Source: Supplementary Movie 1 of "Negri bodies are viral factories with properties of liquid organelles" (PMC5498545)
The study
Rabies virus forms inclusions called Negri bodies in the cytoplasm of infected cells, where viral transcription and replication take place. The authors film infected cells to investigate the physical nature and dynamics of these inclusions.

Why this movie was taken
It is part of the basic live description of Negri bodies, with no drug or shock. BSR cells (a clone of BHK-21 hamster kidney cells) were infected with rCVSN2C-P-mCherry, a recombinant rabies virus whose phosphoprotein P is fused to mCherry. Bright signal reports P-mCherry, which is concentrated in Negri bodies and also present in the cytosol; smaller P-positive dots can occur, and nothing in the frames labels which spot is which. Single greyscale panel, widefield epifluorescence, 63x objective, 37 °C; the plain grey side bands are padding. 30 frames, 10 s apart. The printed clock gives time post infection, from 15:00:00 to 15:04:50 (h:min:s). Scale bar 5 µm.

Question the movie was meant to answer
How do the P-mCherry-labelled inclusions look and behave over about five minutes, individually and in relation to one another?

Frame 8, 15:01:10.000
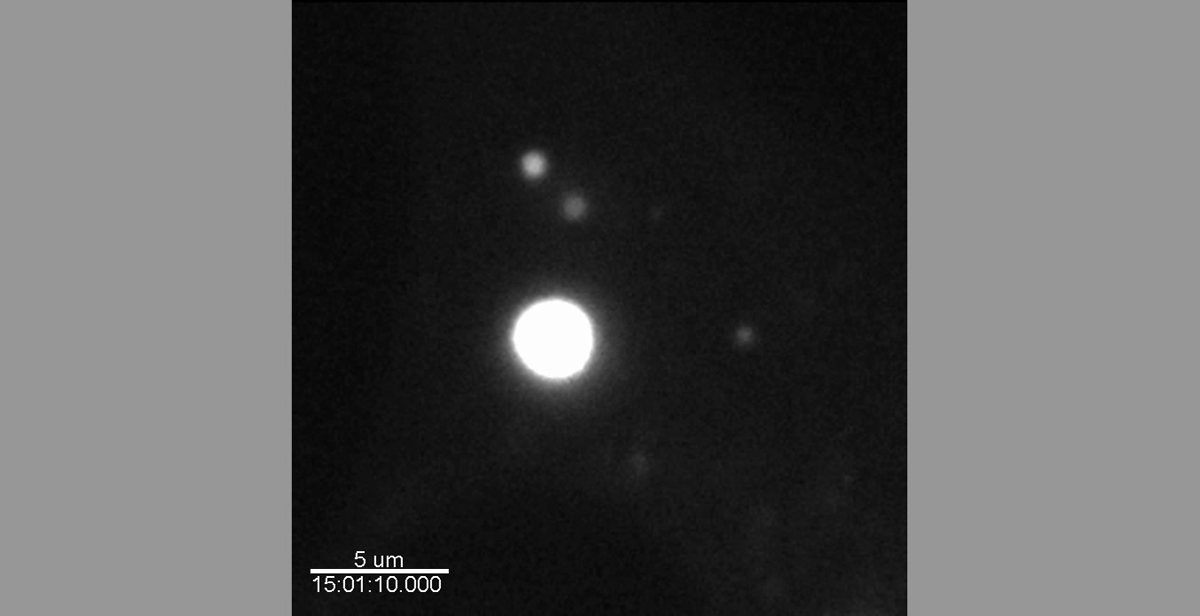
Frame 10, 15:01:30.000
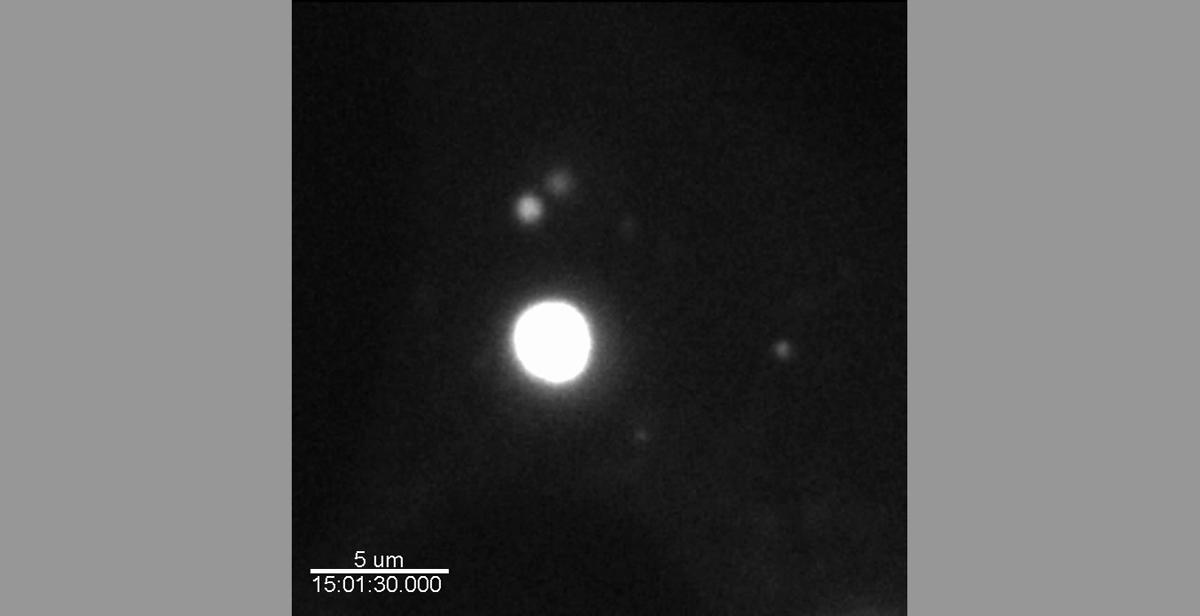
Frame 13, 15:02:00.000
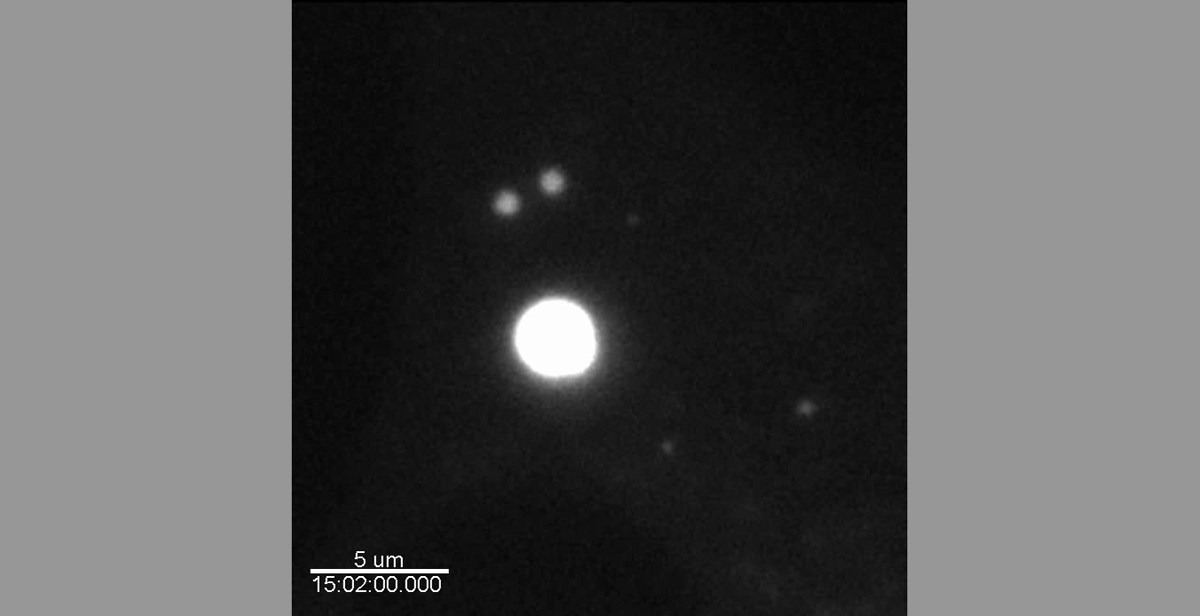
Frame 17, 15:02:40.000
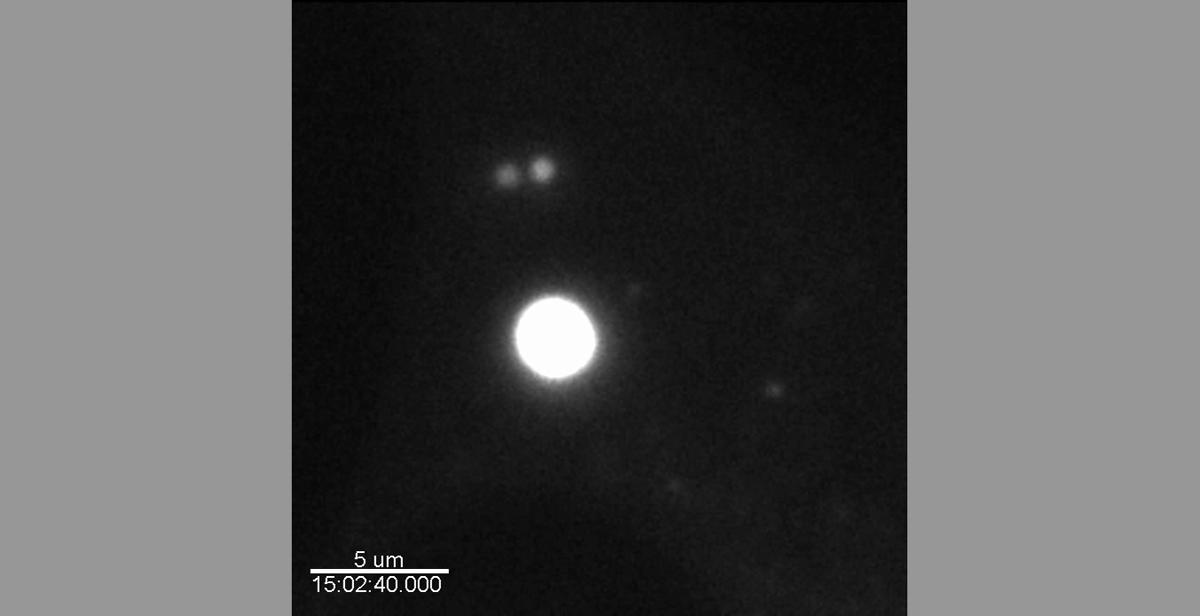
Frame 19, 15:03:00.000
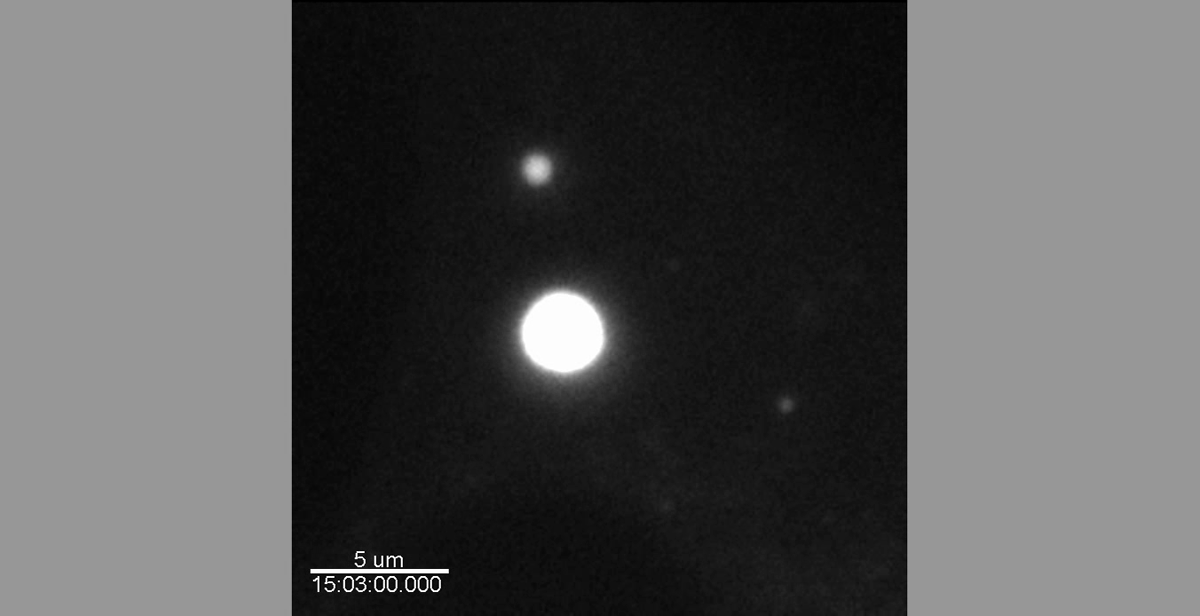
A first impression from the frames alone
The two small bodies swing around each other at nearly fixed spacing for about 80 s before merging, as if tethered or sharing a cage. Seen in frames (estimated by eye from the close-ups): from 15:01:20 to 15:02:40 their centre spacing stays between about 1.3 and 1.8 µm. Meanwhile the line joining them turns about 50° one way until 15:01:50, then turns smoothly back by nearly 90° until 15:02:30. Their relative displacement is about 0.7 µm per 10 s, so eight independent steps would be expected to spread them by roughly 2 µm. The dimmer member also switches, which fits a pair tumbling in depth. Inference: a shared cytoskeletal or ER pocket, or a link such as a microtubule or a nucleocapsid/RNA strand carrying little P, may hold the pair together before fusion. The notes treat this as separate near misses and do not compare the spacing with what independent motion predicts. Chance companionship in one pair remains possible.

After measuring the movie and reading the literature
Two viral droplets circle closely before they merge
In one pair in one cell, two small rabies virus droplets stayed 1.3 to 1.8 micrometres apart for 80 seconds while the line between them swung back and forth, then merged; two pairs in a second movie also stayed close for over ten minutes, but nothing shows that such droplets are physically linked.

What cannot be settled comes first: no cytoskeleton, ER or RNA marker was imaged and there are no 3D tracks, so the cause of this behaviour is untested.

Rabies virus builds liquid droplets, Negri bodies, that merge when they touch. In this movie one pair, in one cell, turns before merging. Centres stay 1.26-1.79 µm apart from 15:01:20 to 15:02:40, while the line joining them turns 52 degrees one way, 88 back, then 38 forward. Drift, saturation, repeated frames and identity swaps do not explain it. Modelled defocus puts depth differences below about 1 µm. The droplets were not touching: fitted radii put contact at about 0.9 µm, and the fused droplet has the summed volume.

So constant a spacing is unusual for free walkers: 0.3-0.5% at the measured step, 6% when actual steps are shuffled, about 2% when any 80 s window counts. Simple confinement does no better. Radial motion is smaller than tangential in the chosen window (p = 0.03), not over the whole approach (p = 0.15). A bound pair should share translation; these steps are weakly anticorrelated. Rotation about a midpoint would also give that, so a link is unsupported rather than excluded.

Movie 2, one more cell, gives two close pairs. One stays within 0.96-2.48 µm for 17 minutes, the other within 0.76-1.79 µm for about 11 minutes and then merges. None of 142 windows of 80 s shows the swing. Motion there is slower; at 160 s it appears in 5 of 86 and 4 of 33 overlapping windows, at 320 s in none. Shifting one partner in time does not significantly loosen either close pair (p = 0.20, 0.06), whereas three other pairings do share motion. Shared movement is thus regional. In the other direction, both close pairs separate less at long times than their own motions predict, a hint of holding with few independent samples.

The best account is ordinary: droplets in a crowded, stirred cytoplasm stay neighbours because surroundings limit escape, and merge on touching. A common pocket is a fair rival; a physical link is less likely.

The paper prints this pair in Fig. 2b from about 30 s before the merged frame, as evidence of fusion, without analysing the approach; the supplement passages add nothing. Trapped active motion of related viral inclusions, fusion after random encounters and slowing of coalescence by confinement are published. What is left is a description of three pairs. Many pairs in fast 3D with markers would decide.

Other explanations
1. Shared pocket bounded by ER or cytoskeleton (about 17%; overlaps with the best reading). For: long companionship, long-lag plateaus, U-L timing p = 0.06. Against: A is not confined (MSD 1.9 µm² by 60 s), a pocket sets no lower limit on spacing, and M-S timing p = 0.20.
2. Physical link or rolling about a common centre (about 8%). For: radial below tangential motion in the window, p = 0.03; estimated 3D spacing roughly constant; anticorrelated steps fit rotation about a midpoint; 160 s swings in both close pairs of Movie 2. Against: window chosen after the fact, no anisotropy in frames 1-9, no visible bridge, weak anisotropy in Movie 2 (0.24 against 0.28 and 0.19 against 0.25 µm), no range this small held for 320 s.
3. Chance between free walkers (about 5%): 1.7-1.9% after scanning; hard to square with Movie 2.
4. Bodies several micrometres apart in depth: very unlikely, and they merge with conserved volume.
5. Drift, identity swap or duplicated frames: excluded.

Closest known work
Nearest: PMC10939199 (opened): vesicular stomatitis virus inclusion bodies move by active diffusion in traps that themselves move; latrunculin A widens the traps. Same: related virus, P-labelled inclusions, confined random motion. Differs: single-particle tracks at 100 frames/s, trap widths near 0.08 µm; no pair analysis in the passages read. Left as new: only a description of how one rabies pair moved before fusion, and two lasting pairs.
PMC6123442 (opened): VSV inclusions fuse on collision within minutes and, with nocodazole, when brought together by random motion; no spacing or rotation analysis in the passages read.
PMC10541124 (opened): crowding and confinement slow coalescence of synthetic droplets; actomyosin activity helps it. Not viral.
PMC10088059 (opened): ER tubules tether P-bodies and mark granule fission; an ER role in NBs is untested.
PMC9767369: rabies N and P condensates, abstract opening only, not opened.

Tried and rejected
Touching and rolling: sphere fits put contact at about 0.9 µm, below every separated frame. Common translation of the pair: absent. Confinement alone as the cause of constant spacing: no gain. Pair-specific timing in Movie 2: not significant in either close pair, while wider pairings share more motion. Longer windows to allow for slower motion: swings at 160 s, none at 320 s. A first Movie 2 script returned no output; the first satellite track jumped after frame 203 and was redone and cut there. Body U before about frame 153 is blurred and near the edge, so a check uses frames 153-249, while the 11 min figure uses 121-249. Not possible here: markers, drugs, 3D, or many pairs.

